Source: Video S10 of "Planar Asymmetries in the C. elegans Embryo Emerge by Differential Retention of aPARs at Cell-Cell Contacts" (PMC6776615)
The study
The authors film living early C. elegans embryos to ask how polarity proteins and the contractile actomyosin cortex behave once cells touch one another, and whether cells become polarized in the plane of the embryo surface.

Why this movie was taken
It follows the polarity protein PAR-3 at stages later than those studied in most of the paper. One wild-type embryo expressing endogenously tagged PAR-3::GFP (shown in grey; brighter means more PAR-3) is seen from its right side, from the 12-cell stage until shortly before the cells Ea and Ep gastrulate. Single panel, spinning disk confocal. For this stage the methods give 26 planes 1 µm apart, every 1 min; which planes are shown in each frame is not stated. The printed clock runs from 00:00:00 to 00:47:00 (read as h:min:s). Scale bar 5 µm. The printed label "MS-E contact" names the border between the cells MS and E; no marker points to it, and the embryo's axes are not labelled.

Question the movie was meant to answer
Where is PAR-3 found on this side of the embryo, and does its distribution change over time?

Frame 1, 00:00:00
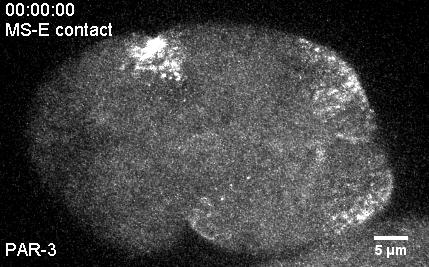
This C. elegans embryo is described as starting at the 12-cell stage, but its layout matches the study's other right-side movies, timed from ABp division, just as EMS cleaves into MS and E. It therefore probably holds about seven cells: four AB cells, MS, E and P2. PAR-3 is a cortical scaffold that works with PAR-6 and the kinase PKC-3. In early embryos, cell contacts are thought to recruit the RhoGAP PAC-1 through E-cadherin; PAC-1 inactivates CDC-42 there, so PAR-6 and PKC-3 favour contact-free, outward-facing cortex (PMC13015541). The movie asks whether PAR-3 also becomes uneven within that outer surface, for example near the MS-E border.

PAR-3 is already unevenly distributed. By comparison with those movies, the dense cluster of puncta lies on ABpr, and the two cells with more dispersed puncta at the anterior pole are ABar and ABal, with a thin line where they meet. A weaker rim lines newborn MS beside its cleft with E. Clustering into puncta fits PAR-3's known ability to oligomerize. Most of the remaining area, including P2 at the opposite pole, shows only diffuse, probably cytoplasmic signal, either because those cells hold little cortical PAR-3 or because this plane cuts beneath their surface.

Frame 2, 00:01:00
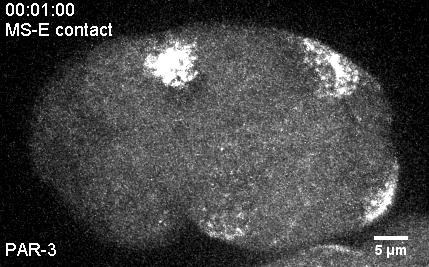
PAR-3 is gathering into denser, more sharply bounded domains. In one minute the ABpr domain changes from loosely scattered puncta into a nearly continuous patch about 8 µm across, centred roughly 2-3 µm further from the embryo's edge. At the anterior pole, ABar and ABal also show tighter patches, each covering only part of the exposed surface. Contact-free cortex is therefore not uniformly loaded with PAR-3, as a simple inside-outside rule would predict.

Cortical flow could sweep PAR-3 clusters together, as actomyosin flow does in the zygote, and further oligomerization could hold them there. In another embryo of this study, myosin and PAR-6 gather on the same AB cells while EMS divides, which fits flow, but neither myosin nor cell-cycle state is visible here. Part of the change may come from a shifted optical plane: the thin line between the anterior cells is gone, and the rim of MS beside the cleft now appears as face-on puncta. Only a few puncta dot E, across the cleft.

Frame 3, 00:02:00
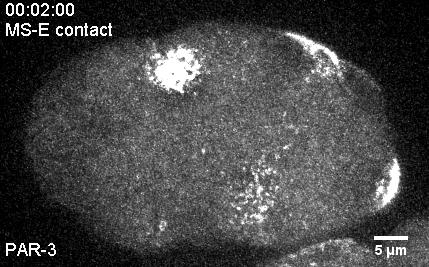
PAR-3 keeps its strongest domain, on ABpr, while its distribution over MS shifts quickly. The densest patch stays compact and moves only 1-2 µm, so it is probably a sustained clustered scaffold rather than a passing aggregate. On MS, the puncta seen at the embryo's edge a minute ago are replaced by a looser, face-on field centred about 7 µm further in, and the cleft with E has largely closed. That closure fits the two new sisters pressing together after EMS cytokinesis. Cortical flow could carry clusters that far, since zygotic flows reach several µm per minute, but cell rounding, embryo rolling or a different plane could also explain it. I cannot tell whether these are the same puncta.

The two anterior domains now lie mostly along the embryo's outline as sharp arcs. They remain on exposed cortex, but seeing them edge-on concentrates their signal, so their extra brightness need not mean recruitment.

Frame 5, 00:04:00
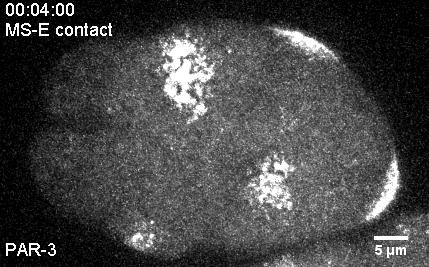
PAR-3 is being remodelled differently in each cell. The ABpr domain stretches from about 8 to 13 µm along one axis, with roughly constant width, and opens from a nearly solid patch into coarse clusters separated by gaps. Its scaffold is therefore less fixed in shape than I suggested at 2 min. The same domain also elongates in another embryo of this study, so this is probably normal; an extending cortical flow or early cell elongation could pull it out.

The looser field on MS does the opposite: after staying scattered for a minute, its puncta condense into fewer, brighter clusters, probably through flow-driven gathering plus oligomerization. A third, smaller domain grows from a few puncta near the margin on E, although a tilting surface could also bring it into view. The anterior arcs are now seen almost entirely edge-on. At the posterior pole, a groove appears at 3 min and deepens by 4 min, separating two bulging cells: P2 is probably dividing into C and P3. Neither shows much cortical PAR-3.

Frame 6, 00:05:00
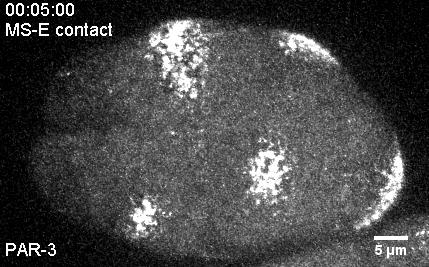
The embryo's outer surface is probably rolling slightly around its long axis, carrying several PAR-3 domains with it. All three face-on domains shift the same way across that axis: the densest, on ABpr, by about 3 µm up to the embryo's margin, the central one on MS by about 2 µm, and the small one on E about 3 µm inward from the opposite margin. Independent cortical flows in separate cells would be unlikely to match so well, but the central domain should move most in a pure roll, so local cell movement or flow probably contributes.

This favours rotation into view, rather than recruitment, for much of the small domain's growth at 4 min. Remodelling within domains continues: the densest one breaks into smaller clusters with wider gaps and broadens near the margin. The anterior domains now show puncta on their inner sides, so more of their surface is seen face-on. PAR-3 still occupies separate patches, with little on the cortex between them. The groove between the presumed C and P3 persists, but no furrow cuts the cells that carry PAR-3.

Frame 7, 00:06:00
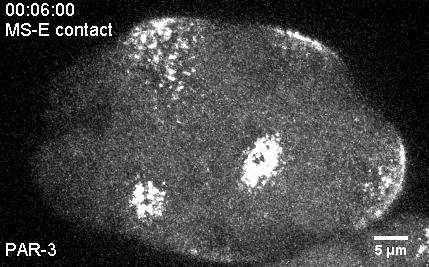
PAR-3 scaffolds are now in opposite phases in different cells: the formerly densest domain, on ABpr, is breaking up while the central one, on MS, consolidates. The first separates into isolated puncta, dims and spreads from about 9 to 11 µm along the embryo's long axis. Rolling toward the margin or a changed plane could dim it, but would not easily widen it along that axis, so some dispersal is probably real. In the zygote, the mitotic kinase PLK-1 limits PAR-3 oligomerization (PMC7859328); approaching mitosis could loosen this patch similarly. No furrow is visible, and a faint darker zone beneath the puncta may be a nucleus that is still intact.

The central domain becomes a compact, almost continuous patch with a small gap, suggesting continued cluster gathering in a newborn cell at another cell-cycle stage. It and the small domain again move about 2-2.5 µm the same way across the long axis, supporting continued rolling. A faint line of PAR-3 now appears at the margin they are leaving, and one anterior domain thins to an edge-on arc while the other shows sparser face-on puncta.

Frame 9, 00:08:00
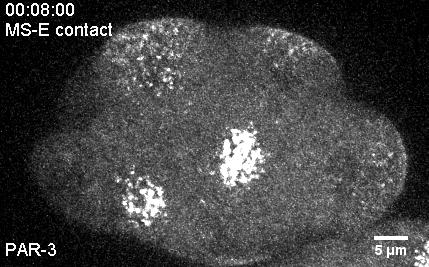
PAR-3 is being lost from the cortex of three AB cells at nearly the same time, while the domains on MS and E stay strong. The formerly densest domain spreads into finer, fainter puncta, and both anterior domains fade to sparse speckle. The end cell's edge-on rim dims too, so simply turning its cortex face-on is a poor explanation, although a changed plane may contribute. These cells also bulge, with deeper clefts beside them, which suggests mitotic rounding. A darker zone about 5 µm across lies inside each, probably a nucleus that excludes PAR-3, so loss seems to begin before the nuclear envelope breaks down. Near-synchronous preparation for mitosis, as sister AB lineages show, would fit shared disassembly of PAR-3 clusters.

The central domain shifts about 3 µm along the embryo's long axis, enlarges slightly and opens irregular gaps. The small domain hardly moves but widens from about 6 to 8 µm as its clusters separate, perhaps an early version of the same loosening. Their unequal movements no longer fit the rolling I inferred earlier; local flow or cell displacement now seems likelier.

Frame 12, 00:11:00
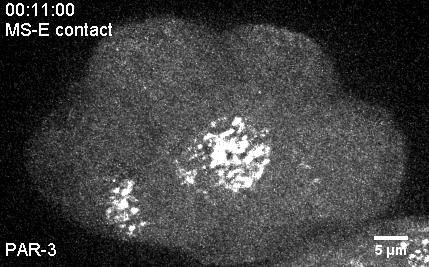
PAR-3 clusters disassemble from the cortex of the three bulging AB cells as they enter mitosis, while the central domain on MS expands. The three cells lose their puncta progressively, first to fine speckle and then, by 11 min, almost completely. Their dark, nucleus-like zones persist to 10 min and are gone or nearly so at 11 min in all three, which is best explained by nuclear envelope breakdown. Their edge-on rims disappear too, so release into the cytoplasm explains the loss better than a changed viewing angle.

MS follows a different schedule. Its main patch grows from about 7 × 9 to 10 × 11 µm and opens into strands and clumps with gaps, and new puncta spread toward the small domain, some gathering about 5 µm beyond the patch. The added cluster area suggests recruitment or clusters entering view, as well as stretching; alternatively, this loosening precedes disassembly, as in the first domain.

The small domain on E shifts about 3 µm toward the nearer pole, narrowing into coarser clusters. This weakens my 8-min reading that it was starting to disperse.

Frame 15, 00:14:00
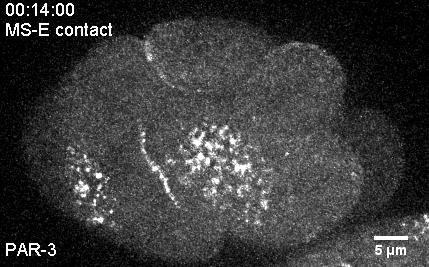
PAR-3 now builds a linear scaffold at what is very probably the MS-E contact. Puncta beside the central domain align into a broken curve about 9 µm long by 12 min, which straightens into a beaded line and reaches about 13 µm by 14 min. It lies between the MS and E domains, where other right-side embryos of this study show the border of these sisters. PAR-3 may be gathered or retained there despite the usual exclusion of PAR proteins from contacts; a border turning edge-on could also sharpen it.

Meanwhile the MS patch loosens into fainter, scattered clusters, supporting the idea that its expansion preceded disassembly. The small domain continues toward the pole and lengthens from about 8 to 13 µm, so I was too quick to discount its dispersal.

Between 13 and 14 min, new clefts split the outlines of the PAR-3-depleted AB cells, and a weaker PAR-3 line marks one. At the anterior pole, where one large cell bulged, a front cell now overlies a dimmer one behind. Coming minutes after the presumed nuclear breakdown, this is probably AB cytokinesis, giving about 12 cells.

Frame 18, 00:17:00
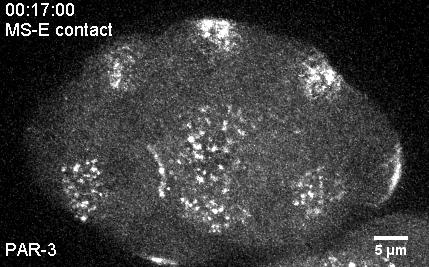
PAR-3 is reassembling on outward-facing cortex that had lost it, in several AB daughters almost together. Weak rims at 15 min become speckled patches by 16 min and bright, separate domains by 17 min: three on the side opposite MS and E, one beyond the central domain, plus an edge-on arc at the anterior pole and another at the margin beside MS and E. Both face-on and edge-on cortex gain signal, so viewing angle alone is unlikely to explain it. The clefts also smooth out, suggesting relaxation after rounding. More domains return than the three I saw disappear, which fits daughters rebuilding PAR-3 clusters after the division suggested by the 14-min clefts, although a changed plane may add some.

The linear scaffold shortens from about 13 to 8 µm and dims, probably because its border shrinks or tilts. The MS puncta spread further and separate into two groups, with no boundary between them, so they probably lie on one cell whose scaffold is dispersing. The small domain on E rounds up to about 9 µm, so its lengthening was not the start of disassembly.

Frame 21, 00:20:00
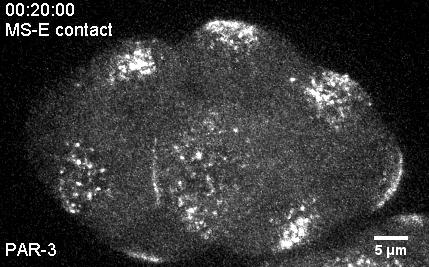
PAR-3 patches are maturing on the AB daughters that recently reloaded them, while MS loses PAR-3 from its surface. Beyond the MS domain, loose puncta collapse within one minute into a dense patch, then stay compact. Such speed suggests cortical gathering plus oligomerization. The three domains on the opposite side also fill in and broaden, consistent with continued assembly after division.

The MS puncta separate most clearly at 18 min, then both groups fade by 19-20 min. The small domain on E keeps its clusters and cluster brightness, so whole-field dimming is unlikely. MS may be releasing PAR-3 as the AB cells did before their division, though its surface may also have left the plane.

The linear scaffold thins but lengthens from about 8 to 10 µm, so it is not steadily shrinking as I suggested. It also straightens as domains around the periphery shift about 2-3 µm in one rotational sense, so the cells probably turn together. The newly compacted patch moves about 5 µm, requiring additional local movement.

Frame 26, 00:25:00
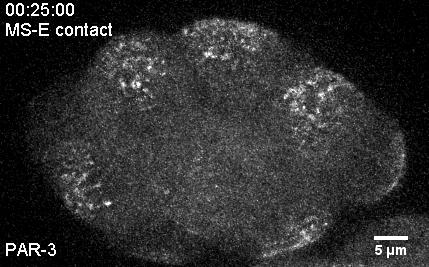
MS finishes losing surface PAR-3, and the neighbouring linear scaffold goes with it. At 21 min the line bends into an arc that continues around the edge of the MS puncta; by 22 min both are faint, and by 24-25 min only diffuse signal remains. Losing edge-on and face-on PAR-3 together fits release from a rounding cell, probably near mitosis, although the surface may also have dropped out of the plane. The arc borders both groups of puncta, as expected if one cell carries both.

Peripheral PAR-3 domains loosen instead of vanishing. The two on neighbouring AB daughters opposite MS and E spread from about 8 to 11 µm and 8 to 14 µm, with fainter, separated clusters, so their compaction at 20 min was temporary. Surface expansion could dilute them, or early disassembly could begin as it did before. The neighbouring embryo dims too, so bleaching or focus may contribute to the fading, but not easily to the spreading.

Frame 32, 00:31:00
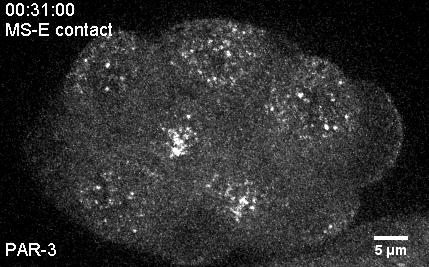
PAR-3 is reassembling where MS had lost it, probably on its new daughters MSa and MSp. At 26-27 min a cleft deepens at the nearest margin and weak PAR-3 lines meet at its inner tip. By 28-29 min a cluster condenses just beside them, and a second patch emerges on their other side. By 31 min the two patches lie about 13 µm apart; the second is still compact, while the first has loosened. Their placement and timing fit MS dividing, and support my reading that one rounded cell had released its PAR-3 near mitosis, although I did not see a furrow complete. Return within minutes argues against bleaching.

E's domain goes briefly the other way. Its puncta become fine and widely scattered, and their total signal is about a third of its 27-min level by 30 min. E normally divides soon after MS, so this may be its mitosis, but a changed plane could contribute.

Peripheral AB domains thin into sparse, isolated puncta over broader areas, and the end cell's rim fades as it bulges beside a deeper cleft. This resembles the earlier disassembly and may mark another approach to mitosis, about 15 min after reloading.

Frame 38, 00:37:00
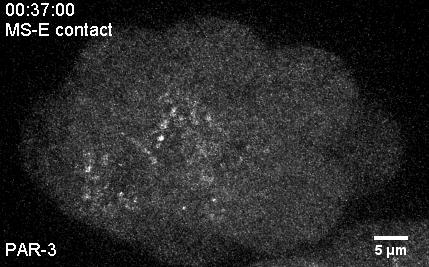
The peripheral AB cells complete a second wave of PAR-3 loss. Their puncta thin from 33 min and are nearly gone by 36 min, while the cells bulge beside deeper clefts. One of them shows a dark, nucleus-like zone at 34-35 min that fades by 36-37 min, as if its envelope broke down. Coming about 25 min after the first loss, with reloading in between, this supports the mitotic entry I proposed at 31 min and fits a shared AB cell cycle.

The two patches on the presumed MS daughters behave differently. Both are compact at 32 min, loosen by 34-35 min, then blur into streaks at 36 min; by 37 min one leaves a broken chevron of puncta and the other has almost vanished. MSa and MSp normally cycle in 22-24 min (PMC4152275), so they are unlikely to be dividing again; cortical remodelling or a changed plane is likelier.

The small domain regains its 27-min signal by 33 min and keeps coarse clusters, arguing against bleaching alone. Between it and the chevron, a faint line about 6 µm long is seen repeatedly from 33 min, probably PAR-3 where an MS daughter meets an E daughter, much as at the earlier MS-E contact.

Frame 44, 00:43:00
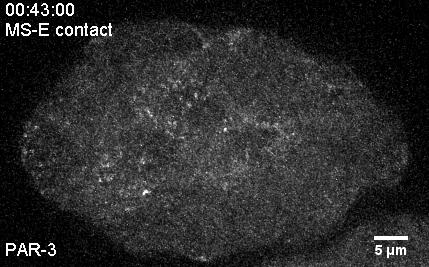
PAR-3 starts reloading onto peripheral cells, but sparsely, while the domains on the presumed MS daughters recover and then loosen again. Puncta reappear along the exposed edge of the posterior end cell at 39-40 min, a thin line forms at a cleft between AB cells at 40-41 min, and weak puncta dot the AB cells by 43 min. The deep clefts have mostly smoothed out, so this repeats the return after the first loss and fits AB daughters leaving mitosis, though I saw no furrow.

Both MS-daughter patches return as clear puncta within one minute, so my 37-min impression that one had nearly vanished was not lasting loss; a brief plane change or cortical rearrangement fits better. The patch farther from the small domain then spreads to about 12 µm, and by 42-43 min mainly a broken line about 9 µm long remains, probably along a cell border. Border retention could explain this, but darker rounded areas, possibly nuclei, suggest the plane may now pass beneath the surface. The small domain dims sharply for one minute at 38 min, recovers fully by 41-42 min, and then has fewer clusters at 43 min.

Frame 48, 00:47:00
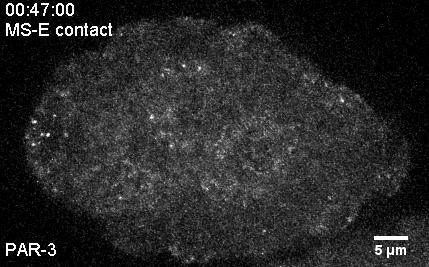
The small domain, on the E lineage, now loses its clusters. Coarse puncta remain at 44 min, but mostly faint speckle is left by 45-46 min. The posterior end cell gathers bright puncta on its exposed cortex meanwhile, so bleaching alone cannot explain the loss. Mitosis is an unlikely cause if these are Ea or Ep, which normally cycle for about 40 min (PMC4152275); a surface tilting out of the plane, or remodelling before ingression, could do it.

Peripheral reloading continues modestly. Puncta collect along AB cells near the anterior pole from 45 min as their outlines bulge, and a broken row remains at 47 min. Clefts reappear there, so the smoothing I noted at 43 min was weak evidence of mitotic exit.

The broken line between central cells separates into clusters by 46 min and sparse puncta by 47 min, so PAR-3 is not stably held at that border. Overall, outward-facing PAR-3 is patchy and repeatedly remodelled, probably with each lineage's cell cycle, and linear PAR-3 appears only for part of the time, most strongly at the probable MS-E contact.

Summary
PAR-3, a scaffold able to oligomerize, forms clusters that assemble, spread and leave the cortex on different schedules in different cells. Comparison with the study's other right-side movies suggests that filming starts as EMS divides, at about seven cells, earlier than the stated 12-cell stage; P2 probably divides at 3-4 min. At 0-5 min PAR-3 occupies separate patches covering only part of each exposed surface, on three AB cells, MS and E. The AB cells lose it at 8-11 min as they bulge and their nuclear shadows vanish, divide at about 14 min, and their daughters reload it at 16-17 min. A second AB loss runs from about 31 to 36 min, with sparse return by 43 min.

The MS domain expands at 8-14 min, while a beaded PAR-3 line assembles between MS and E at 12-14 min. Patch and line disappear together by 24-25 min, probably as MS rounds. Two patches appear by 31 min, probably on its daughters, then loosen, recover and disperse. The E domain dips at about 30 min, perhaps as E divides, recovers by 33 min, and loses most clusters by 46 min. Bleaching contributes to the late dimness: diffuse signal falls about 40% over the movie.

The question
The movie shows that PAR-3's distribution changes. It lies in separate outer-surface patches at 5 min, is lost from AB cells but kept on MS and E at 14 min, returns to AB daughters while MS is nearly empty at 25 min, and is sparse at 47 min. PAR-3 also appears at some cell borders. The strongest line, between the MS and E domains, is very probably the MS-E contact: it is absent at 5 min, strong at 13-18 min and gone by 25 min. A fainter line returns from 33 min, probably between their daughters. Other borders show weaker or briefer lines, so enrichment looks selective. Without a membrane marker or fixed plane, I cannot distinguish recruitment from retention.

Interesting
1. AB cells lose PAR-3 twice, about 25 min apart, with return between. In the first loss, puncta fade before the nuclear shadows vanish in all three cells. PLK-1 might dissolve the clusters, as it limits PAR-3 clustering in zygotes (PMC7859328). I am fairly confident of cell-cycle coupling, less so of PLK-1. Filming PAR-3 with histone and membrane markers, then acutely inhibiting PLK-1 or expressing a PLK-1-resistant PAR-3, would test this.

2. The MS-E line stays bright while the neighbouring MS patch loosens, so this border may hold PAR-3 normally kept off contacts. I am fairly sure of the line, but unsure that it is selective recruitment. Full-volume imaging with a membrane marker, plus photobleaching and PAC-1 or E-cadherin depletion, could separate recruitment, retention and viewing angle.

3. Loose puncta compact within a minute around 1 and 18 min, and patches occupy only part of exposed cortex. Actomyosin flow could gather clusters; myosin and PAR-6 gather on the same AB cells in another movie of this study. I am only modestly confident, because cells also move. Faster imaging with myosin, acute myosin inhibition and oligomerization-defective PAR-3 would test it.

